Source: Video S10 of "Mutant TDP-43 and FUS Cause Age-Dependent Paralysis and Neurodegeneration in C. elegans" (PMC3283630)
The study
The authors made transgenic C. elegans expressing full-length, untagged human TDP-43 or FUS, wild type or carrying an ALS-linked mutation, in the 26 GABAergic motor neurons (unc-47 promoter), and assessed the worms' movement on plates and in liquid.

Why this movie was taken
It belongs to a set filmed at time 0 and after 6 hours in liquid culture for several strains. This one shows N2 worms, the non-transgenic wild-type control, after 6 hours. Synchronized young adults were placed in 96-well plates (20 µl and 20-30 worms per well) and kept at 20°C on a shaker. It is a single greyscale stereomicroscope view of a well, with no fluorescent marker. The dark clumps in the well are not identified by the paper. The methods give 300 frames per second, but whether the 299 frames of this file keep that rate is unsure. No clock or scale bar is visible in the supplied frames.

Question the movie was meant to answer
How do non-transgenic worms move, if at all, after 6 hours in liquid?

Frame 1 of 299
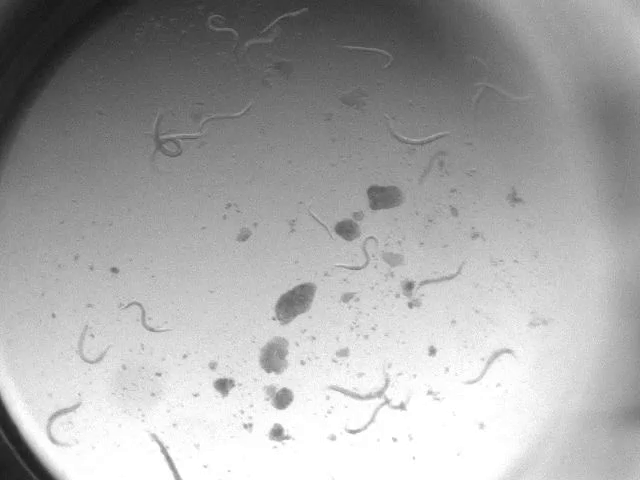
These are young adult wild-type worms, each a muscular tube that bends in the dorsoventral plane. In C. elegans generally, cholinergic motor neurons contract body-wall muscle on one side while also driving GABAergic D-type neurons, which relax the muscle opposite. Alternating this pattern produces swimming, in which a healthy adult thrashes through C-shaped bends at roughly two cycles per second. The D-type cells are 19 of the 26 GABAergic neurons that carry human TDP-43 or FUS in the study's transgenic strains. N2 carries no transgene, so this well tests whether six hours of swimming, without any added protein, impairs movement by itself. That matters because wild-type worms in other studies alternate long bouts of swimming with quiescence.

In this instant, the roughly twenty worms hold very different postures: open C-shapes near the well edge, S-shapes and hooked ends elsewhere, and a few nearly straight bodies. Their muscles therefore seem able to bend the body both ways, and the animals are probably at different phases of independent cycles rather than uniformly limp or rigid. Some overlap, including a tightly curled group and a pair touching. A single frame cannot separate active thrashing from held postures; later shape changes must decide. The dark clumps are unidentified, possibly bacterial food or debris.

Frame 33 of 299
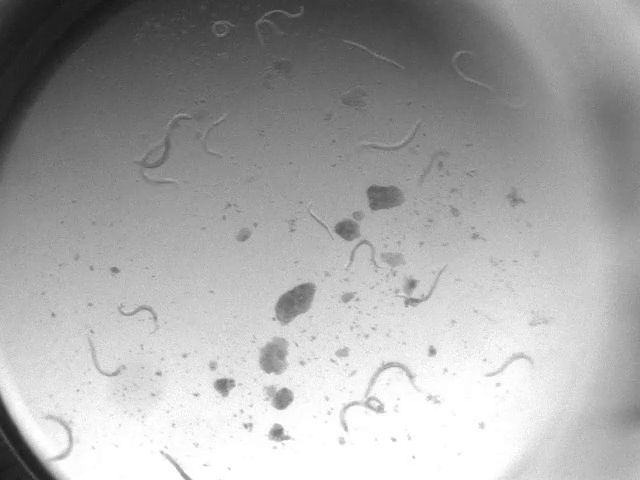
Many of these wild-type worms are still actively swimming after six hours. The animal at the right of the lower group swings from an arch to the opposite bend and back about twice, roughly once per 16 frames, and the large worm at the lower well edge and the one above the central clumps repeat at a similar pace. Such reversals require contraction to alternate between dorsal and ventral muscle, probably with D-type GABAergic inhibition relaxing the opposing side. At 300 frames per second this would be nearly 19 cycles per second, implausibly fast for C. elegans; about 30 frames per second would give the usual two.

Not all worms share this rhythm, so the mixed postures were not just different phases of one cycle. The central S-shaped worm slowly becomes an arch, an upper one straightens and stays straight, and another tightens into a ring. The large worm in the tightly curled group does the reverse: after about 26 frames as a coil it springs open within about five and stretches into an S, so a deep coil can be released quickly.

A short, nearly straight worm barely changes; it may be quiescent, but injury or death cannot be excluded. A faint curved body also stays put and lacks the crisp outline of the other worms, so it may be a carcass or debris.

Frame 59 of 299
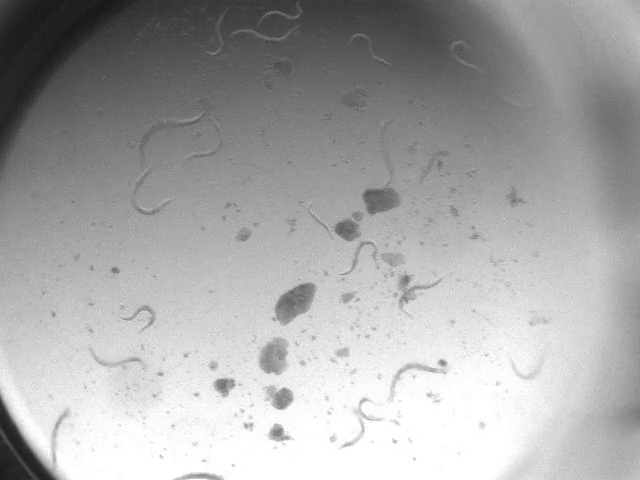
The wild-type motor circuit is still generating sustained rhythm in many animals. The rightmost lower worm passes from U to arch and back to U in about 16 frames, and the large worm beside the lower pair completes about two cycles in 24. Their different tempos fit each animal running its own rhythm.

The upper worm I described as staying straight now bends one way, then the other, so it had only paused and its neuromuscular system works. The ringed worm near the top uncoils into a shallow S, while the central arched worm closes into a ring, holds it for at least ten frames, then reopens. These slow, deep bends are probably prolonged one-sided contraction, perhaps during turns or a change of gait, rather than paralysis.

The short straight worm and the faint curved body still do not move. If this file runs near 30 frames per second, the interval lasts under a second, too brief to distinguish quiescence from injury or death.

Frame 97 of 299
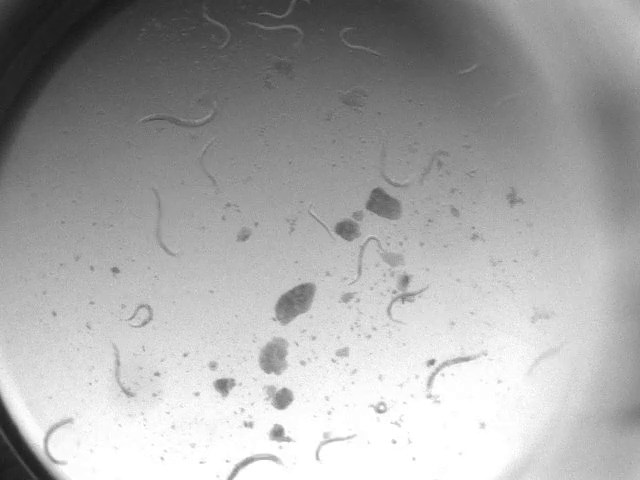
The wild-type motor circuit keeps a steady beat and turns it into thrust. The worm beside the small central clump repeats its C, straight and U shapes every 19 frames or so. The large worm beside the former lower pair cycles about every 13 and advances roughly half a body length, past a speck that had lain at its far end. The upper worm rocks the clump it touches as it bends, so its muscles can push against a load.

Other animals coil instead. The central worm closes into a ring again and reopens, always toward the same side here, which suggests a repeated turn rather than full alternation. The lower pair separates: one worm swims off while a smaller one winds into a tight coil and holds it for about 19 frames. That probably reflects sustained one-sided contraction, but its cause is unclear.

The short straight and faint curved worms remain still. At the likely 30 frames per second, that is only about three seconds in all.

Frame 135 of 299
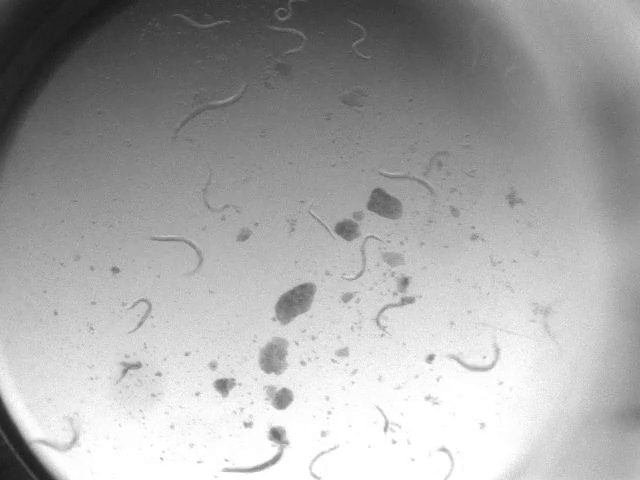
The motor circuits of these wild-type worms can leave a coil and resume bending, so the tight coil was temporary rather than a spastic end state. The small coiled worm opens within about six frames, then forms C-shapes and straighter postures; muscle on the contracted side evidently relaxed, probably with D-type inhibition contributing.

Coiling itself recurs in other animals. The worm above the lower well edge on the opposite side folds from nearly straight into a compact knot, then begins to loosen, while the ringed worm above it opens into a hook and mostly holds it. These may be deep turns or gait changes.

Regular swimmers keep their tempos: the worm at the small central clump repeats every 19 frames, and the large worm below it settles into alternating arches and U-shapes about every 13. The hooked worm beneath the short straight one moves mainly one end, suggesting locally restricted bending. The short straight and faint curved worms remain still, cause unresolved.

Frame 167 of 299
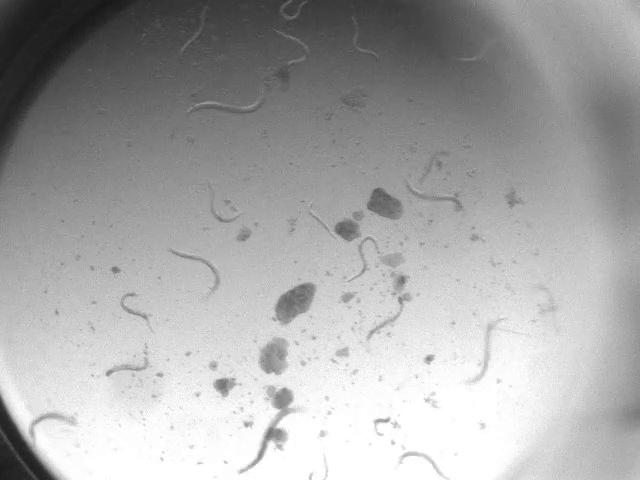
The wild-type swimming circuit is holding its tempo. The worm left of the central clumps passes from arch to straighter body to U and returns to nearly the same posture about every 16 frames. Several others, including the one beside the largest upper clump, keep a similar pace but not the same phase, consistent with independent rhythms. That worm moves roughly half a body length toward the faint curved animal, and the large worm at the lower edge pushes past its clump, so bending still yields thrust.

Coiling remains reversible. The knotted worm unwinds, closes into a ring again, then opens; the ring at the top edge loosens only at the end. A small worm near the lower edge stays nearly straight, then folds sharply. These are probably deep turns, though out-of-plane tilting could exaggerate them.

The hooked worm now reshapes both ends, weakening my suggestion of locally restricted bending. The short straight and faint curved worms still show no clear movement.

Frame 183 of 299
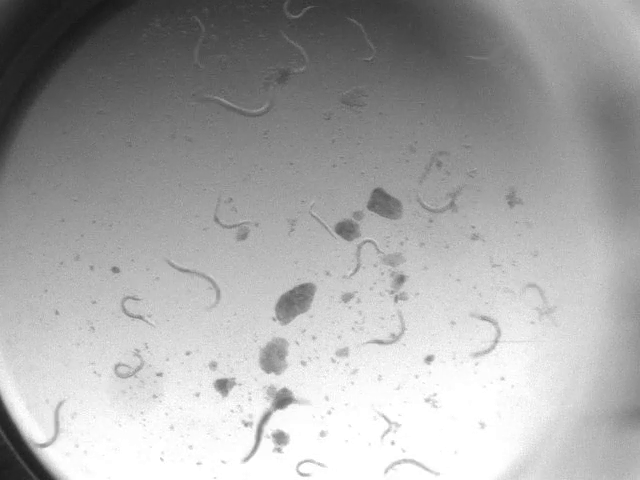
The wild-type motor circuits still alternate dorsal and ventral bending without visible slowing. The worm left of the central clumps passes through arch, U and back to its starting posture in 16 frames, matching its previous cycle. The lower-left edge worm repeats an arch in about 12 frames, so tempo varies between animals. The worm at the small central clump sweeps its free end from one side to the other while its opposite end stays near the clump. Its muscles bend in both directions, but contact or drag may limit progress there.

The formerly knotted worm closes into a ring again, mostly over the last eight frames, while the ring at the top edge opens into a broad U. The small folded worm near the lower edge unfolds within about eight frames. Relaxation after strong bending therefore still works, though why some animals repeatedly coil remains unclear.

The central hooked worm now largely holds its posture, so it may be pausing. The short straight worm and the faint curved body remain still.

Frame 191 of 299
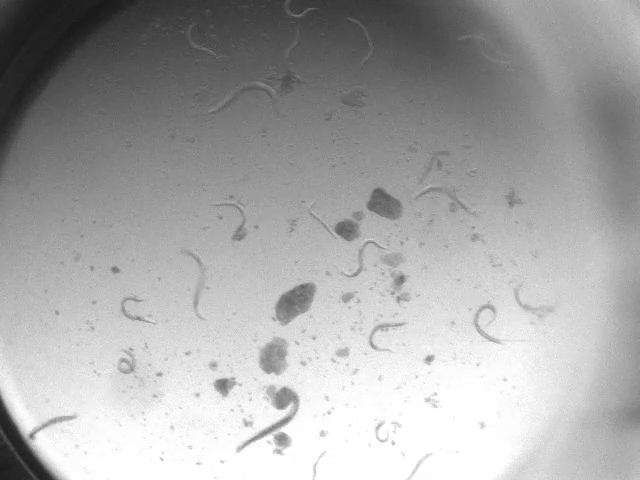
The wild-type motor circuits drive about half a swimming cycle here, and several animals reverse their bend. The large upper worm and the one beside the largest upper clump each go from U to arch in eight frames, as their roughly 16-frame rhythm predicts. The worm left of the central clumps closes into a C, lingers there for about two frames, then opens rapidly. That pause near peak bend is probably where excitation hands over to the opposite muscle, with D-type inhibition releasing the contracted side.

Deep bends also occur within active swimming: the large C-shaped worm at right straightens, then loops toward its other side. Looping is therefore not proof of failed alternation. The knotted worm instead winds tighter on one side, without reversing.

The central hooked worm shifts its lower end slightly, so its pause was incomplete. The hooked worm above the knotted one holds its shape, and the short straight and faint curved worms remain still.

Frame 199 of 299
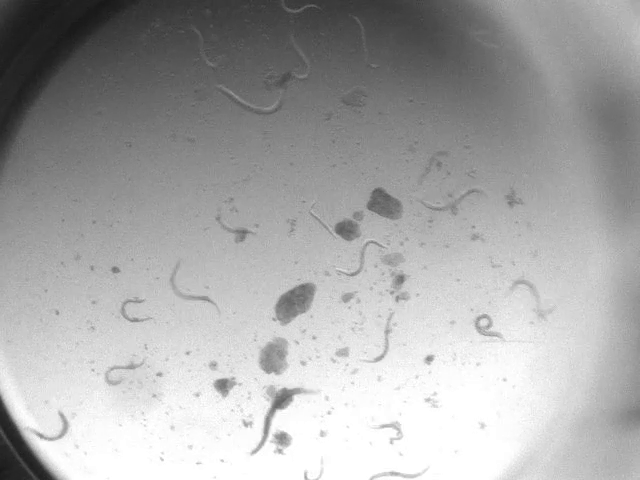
The wild-type motor circuit completes the other half of its cycle, and one animal shows the bend travelling along the body. In the worm left of the central clumps, a curve forms near its lower end, deepens, then moves toward the upper end over about five frames, while the lower tip starts bending the opposite way. In other work, motor neurons pass such waves along by sensing the bend of the neighbouring segment; if this worm is swimming forward, its lower end is the head.

The large upper worm and the one beside the largest upper clump return from arch to U in eight frames, supporting their roughly 16-frame rhythm. The lower-left edge worm also reverses.

The knotted worm relaxes into an open hook, while the looped worm at right winds into a tight coil, so coiling and release occur independently between animals. The hooked worm above the knotted one barely changes, and the short straight and faint curved worms remain still.

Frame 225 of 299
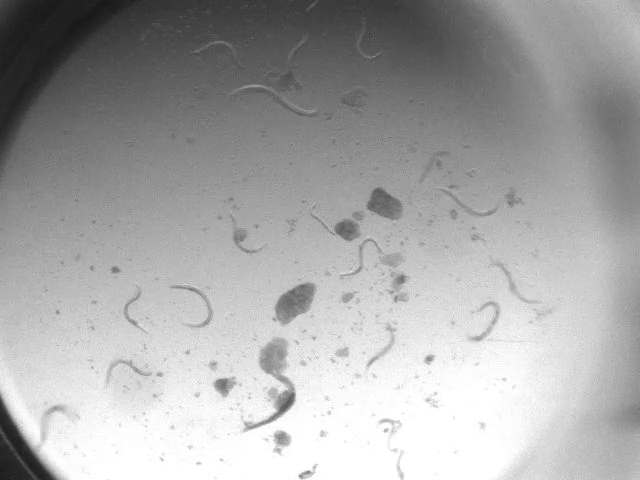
The wild-type motor circuits keep rhythm in most swimmers, while one of them has stopped to coil. The worm left of the central clumps returns to nearly the same C-shape after about 17 frames, then swings to the opposite C by the end. The large upper worm repeats its U-shape in about 15 frames, so neither shows visible slowing.

The coiled worm at right is the large animal that had been beating about every 14 frames beside the former lower pair. It stays tightly wound for roughly 13 frames, unwinds into an open hook within about nine, then starts to loop again. Its coil therefore interrupts a working rhythm; in other work, swimming worms can stop and curl into an O or 6 shape [PMC4102393]. Its contracted muscle probably relaxes once one-sided excitation ends, with D-type inhibition perhaps helping. The formerly knotted worm briefly bends its far end the opposite way, then curls that end deeply toward the same side as its first hook. It may have a side bias, or be performing turns.

The hooked worm above it slowly opens and then holds the new shape: it is sluggish, not rigid. The short straight worm shifts its hooked upper tip slightly, a first hint that it is alive. The central S-shaped worm barely shifts, and the faint curved body shows no change.

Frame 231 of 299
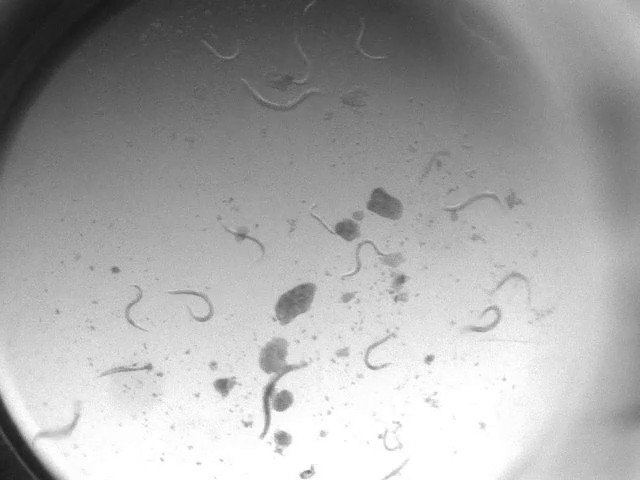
The wild-type motor circuits complete roughly half a swimming stroke, and bends reverse in several animals. The lower-left edge worm passes from arch through nearly straight to U in six frames, fitting its roughly 12-frame cycle. The large worm at the lower clump also reverses its main curve, while the one beside the largest upper clump deepens its U before flipping into an arch. These reversals need excitation to switch sides, probably while D-type inhibition releases the previously contracted muscle.

Other animals redistribute a bend without reversing it. The recently unwound worm at right closes into a ring again, then opens one end while keeping its loop on the same side. The large C-shaped worm at lower left, the same animal that had been beating about every 17 frames beside the central clumps, now misses its reversal: it straightens along one half as its other end curls inward. Contraction seems to be held on one side and shifted along the body, so a regular swimmer is leaving its rhythm.

The small S-shaped worm beside it holds its posture, and the short straight worm and faint curved body barely change. At the likely 30 frames per second, this covers only 0.2 seconds, so holding still here says little about fatigue.

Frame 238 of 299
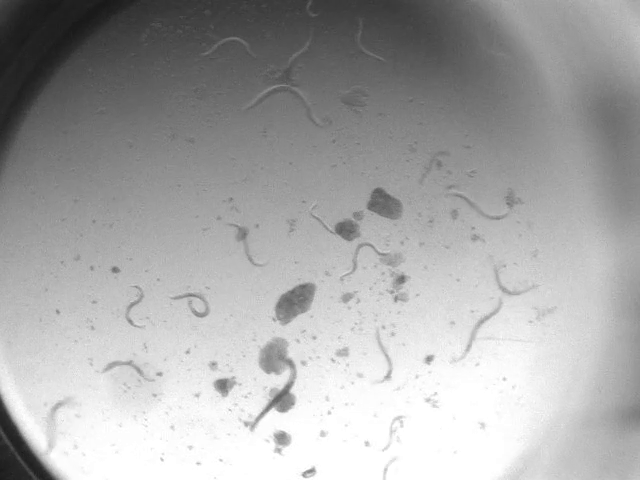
The wild-type motor circuits drive another half-stroke, and the reversal itself is quick. The large upper worm flattens from its U within about two frames and is already an arch two frames later, while the lower-left edge worm flips from U to arch, keeping its roughly 12-frame cycle. Another worm lies with one end at the small clump left of the largest upper clump; its free end swings across and hooks to the opposite side while the body beside the clump moves little, so the new bend grows from one region rather than everywhere at once.

Two looped animals uncoil: the ringed worm at right stretches into a long shallow S within about four frames, and the small one near the lower edge opens into an S. The large C-shaped worm instead slowly tightens its loop. The formerly knotted worm unfolds from a dark, foreshortened end, so its apparent straightness was probably partly bending in depth.

The small S-shaped worm, the short straight worm and the faint curved body show no clear movement; the central S-shaped worm barely shifts.

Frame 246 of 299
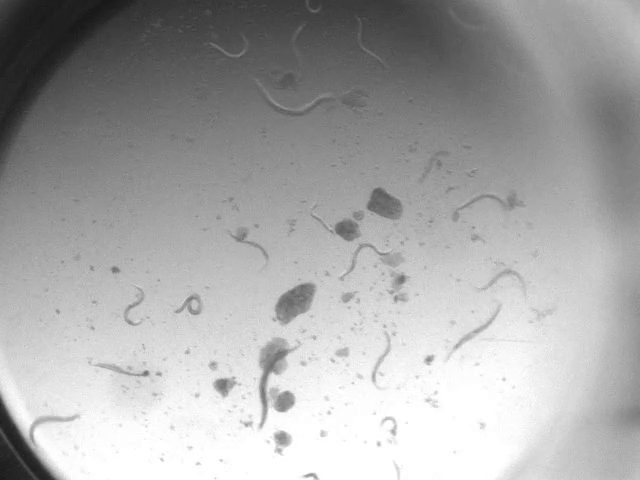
The wild-type motor circuits carry several swimmers through another half-stroke, and the order of bending suggests how the reversal spreads. The large upper worm changes from arch to a shallow S within about three frames, then becomes a full U: opposite bends coexist along the body for a moment, as expected if excitation switches sides region by region, probably with D-type inhibition relaxing the old side. The worm at the clump left of the largest upper one first curls its free end into a U, then flips it into the opposite arch. The lower-left edge worm leaves its arch, swings to the opposite bend and forms an arch again, keeping its 12-frame pace.

The large C-shaped worm keeps tightening into a small ring, while the formerly knotted worm straightens within three frames and holds that shape.

The small S-shaped worm deepens its lower bend slightly, so it is sluggish rather than still, as I had called it. The central S-shaped worm, the short straight one and the faint curved body show no clear change.

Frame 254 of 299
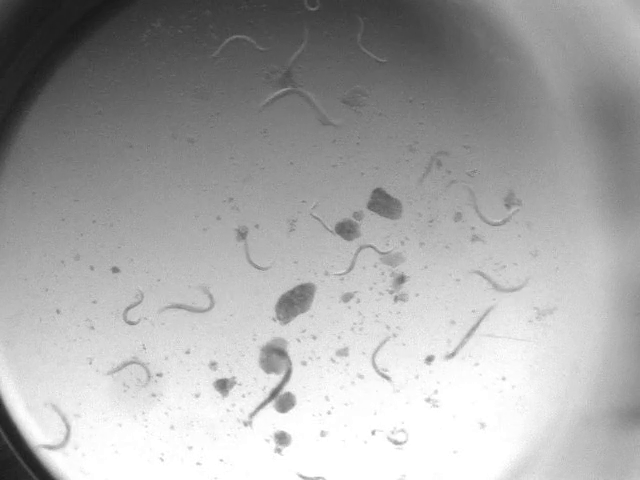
The wild-type motor circuits complete another half-stroke, and they again release deep bends quickly. The large upper worm flips from U to arch while the one beside the largest upper clump does the reverse, each through a brief S-shape. These two bent almost in step around frames 183-199 and now beat in roughly opposite phase, so their periods must differ slightly, as expected if each animal runs its own rhythm. In the worm at the clump left of the largest upper one, the free tip turns toward the new side first while the older bend persists nearer the clump; the reversal then spreads until the body forms a J. This fits excitation switching sides region by region, probably with D-type inhibition relaxing the old side.

The large C-shaped worm holds its ring for about five frames, then springs into an open hook within two or three. The formerly knotted worm leaves its straight posture as a bend starts near its dark end and deepens.

The central S-shaped worm slowly sweeps its lower end outward, so it is sluggish, not immobile. The small S-shaped worm and the short straight one barely shift; the faint curved body remains still.

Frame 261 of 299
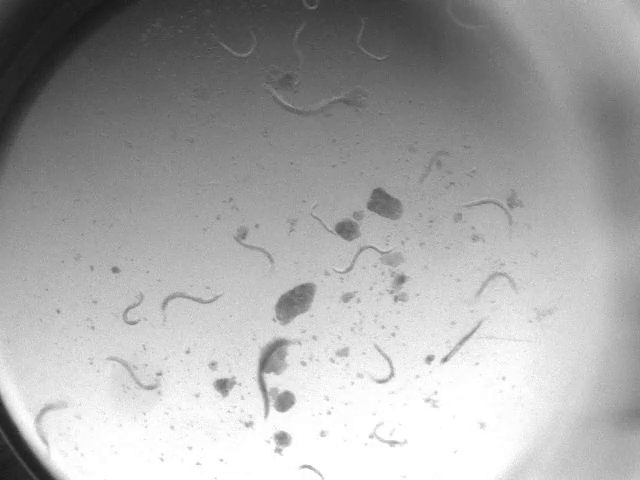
The wild-type motor circuits complete the return half-stroke, and two worms that had been coiling now alternate sides. After its ring, the large C-shaped worm opens its hooked end while its other tip bends the opposite way; within about five frames that new arch spreads over much of the body, leaving only a slight upturn of the old bend. The formerly knotted worm turns its arch into an S within about two frames and reaches the opposite bend by about frame 260, so it has no fixed side bias. Both fit excitation and D-type inhibition exchanging sides progressively along the body, and suggest the coils were passing deep turns.

The large upper worm returns from arch to U as the one beside the largest upper clump does the reverse. Both keep a rhythm of about 15 frames and stay in roughly opposite phase. The lower-left edge worm also reverses fully, and the large worm at the lower clump flips its main curve, so big bodies still produce strong alternating bends.

The small ringed worm near the lower edge opens into a shallow curve. The small S-shaped, central S-shaped and short straight worms barely change.

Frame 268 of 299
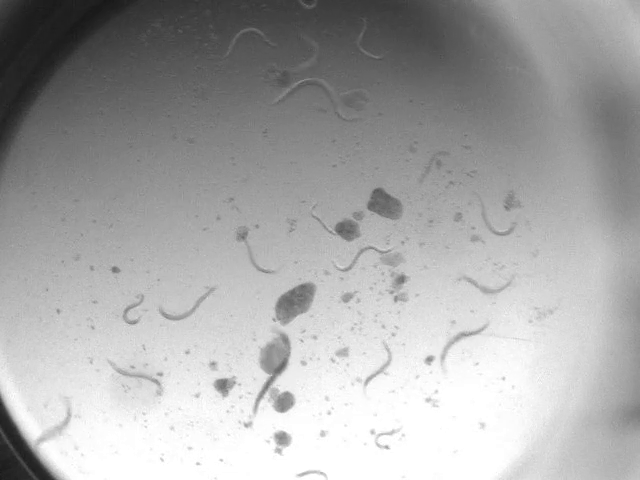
The wild-type motor circuits produce another half-stroke, and the large C-shaped worm now completes the alternation it began after its ring. One end swings outward first while the rest stays arched, giving a brief S; the arch then disappears within about two frames, and the body deepens into a U. This strengthens the reading of the ring as a passing turn, with excitation switching sides progressively and D-type inhibition probably releasing the old side.

The large upper worm and the one beside the largest upper clump reverse again and remain in roughly opposite phase. The lower-left edge worm flips within about four frames and is already reshaping toward an S, so it still beats faster. The worm at the clump left of the largest upper one bends its free end to the new side while its other end stays at the clump.

The formerly knotted worm keeps its new bend until about frame 265, then straightens and begins to curl one end back toward the first side, so it too is swimming again. The small S-shaped, central S-shaped and short straight worms barely change.

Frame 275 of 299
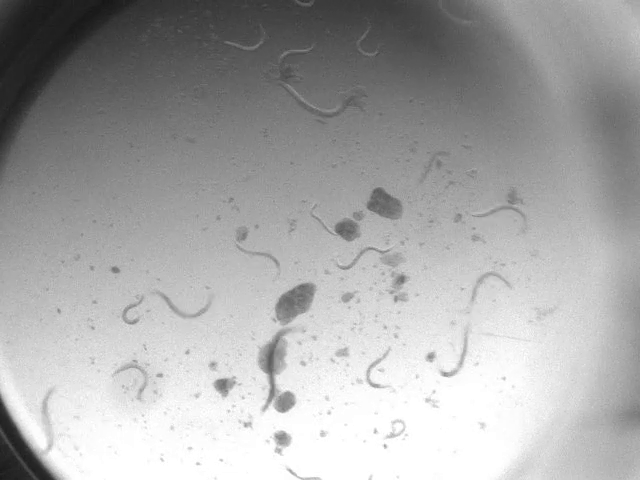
The wild-type motor circuits drive another round of reversals, and in several animals one end changes side first. The large worm at the lower clump first loses its C at the upper end; that end then hooks the opposite way while the rest of the body is only straightening. The large C-shaped worm deepens its U for about five frames, then turns one end outward into an S, so its alternation continues for another stroke. Both fit excitation switching sides region by region, probably with D-type inhibition relaxing the old side.

The large upper worm returns to a U as the one beside the largest upper clump becomes an arch, still in antiphase. At right, two swimmers bend until their ends meet and look like one long S; each still reshapes separately.

The formerly knotted worm tightens its arch and the small one near the lower edge curls into a ring, so deep bending recurs. The small S-shaped, central S-shaped, short straight and faint curved worms barely change.

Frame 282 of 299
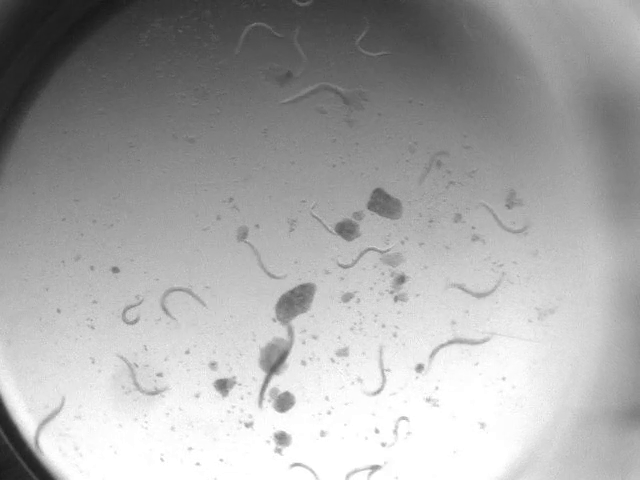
The wild-type motor circuits reverse most swimmers once more. In the formerly knotted worm, the arch gives way to an S and then to an opposite bend that is established by about frame 280. This is its second reversal to that side in about 20 frames, so it has resumed alternating at a swimming pace, and its knots were temporary.

The two swimmers that met at right part within about two frames and reverse separately. The lower one goes from a hooked U through a fast S to an arch, while the upper one goes from arch to U, so contact did not lock their rhythms together. In the large worm at the lower clump, the upper end again changes side before the rest, consistent with excitation switching region by region. The large C-shaped worm completes another stroke into a deep arch, and the small ringed worm opens into an S.

The small S-shaped, central S-shaped and short straight worms barely change.

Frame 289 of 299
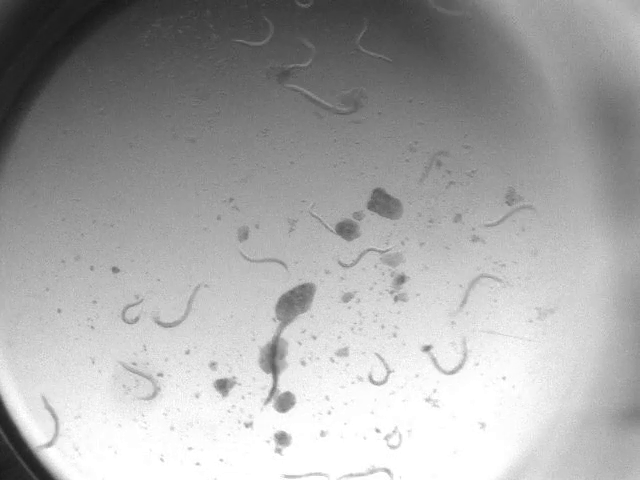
The wild-type motor circuits complete another half-stroke, and the bend again sweeps along the body rather than appearing everywhere at once. In the lower of the two right-hand swimmers, the end nearest a small particle turns first, making a brief S; the old arch then fades and the body becomes a full U. The particle shifts with that tip, so the stroke moves nearby material, or the particle is stuck to the worm. In the large worm at the lower clump, a C-shaped bulge moves from the upper end toward the lower one and flattens. Both fit excitation switching sides in one body region after another, probably with D-type inhibition relaxing the old side.

The large C-shaped worm, the lower-left edge worm and the large upper worm also reverse, so none visibly falters. The small worm near the lower edge curls from its S into a ring again, another deep bend rather than a lasting coil.

The small S-shaped, central S-shaped and short straight worms barely change.

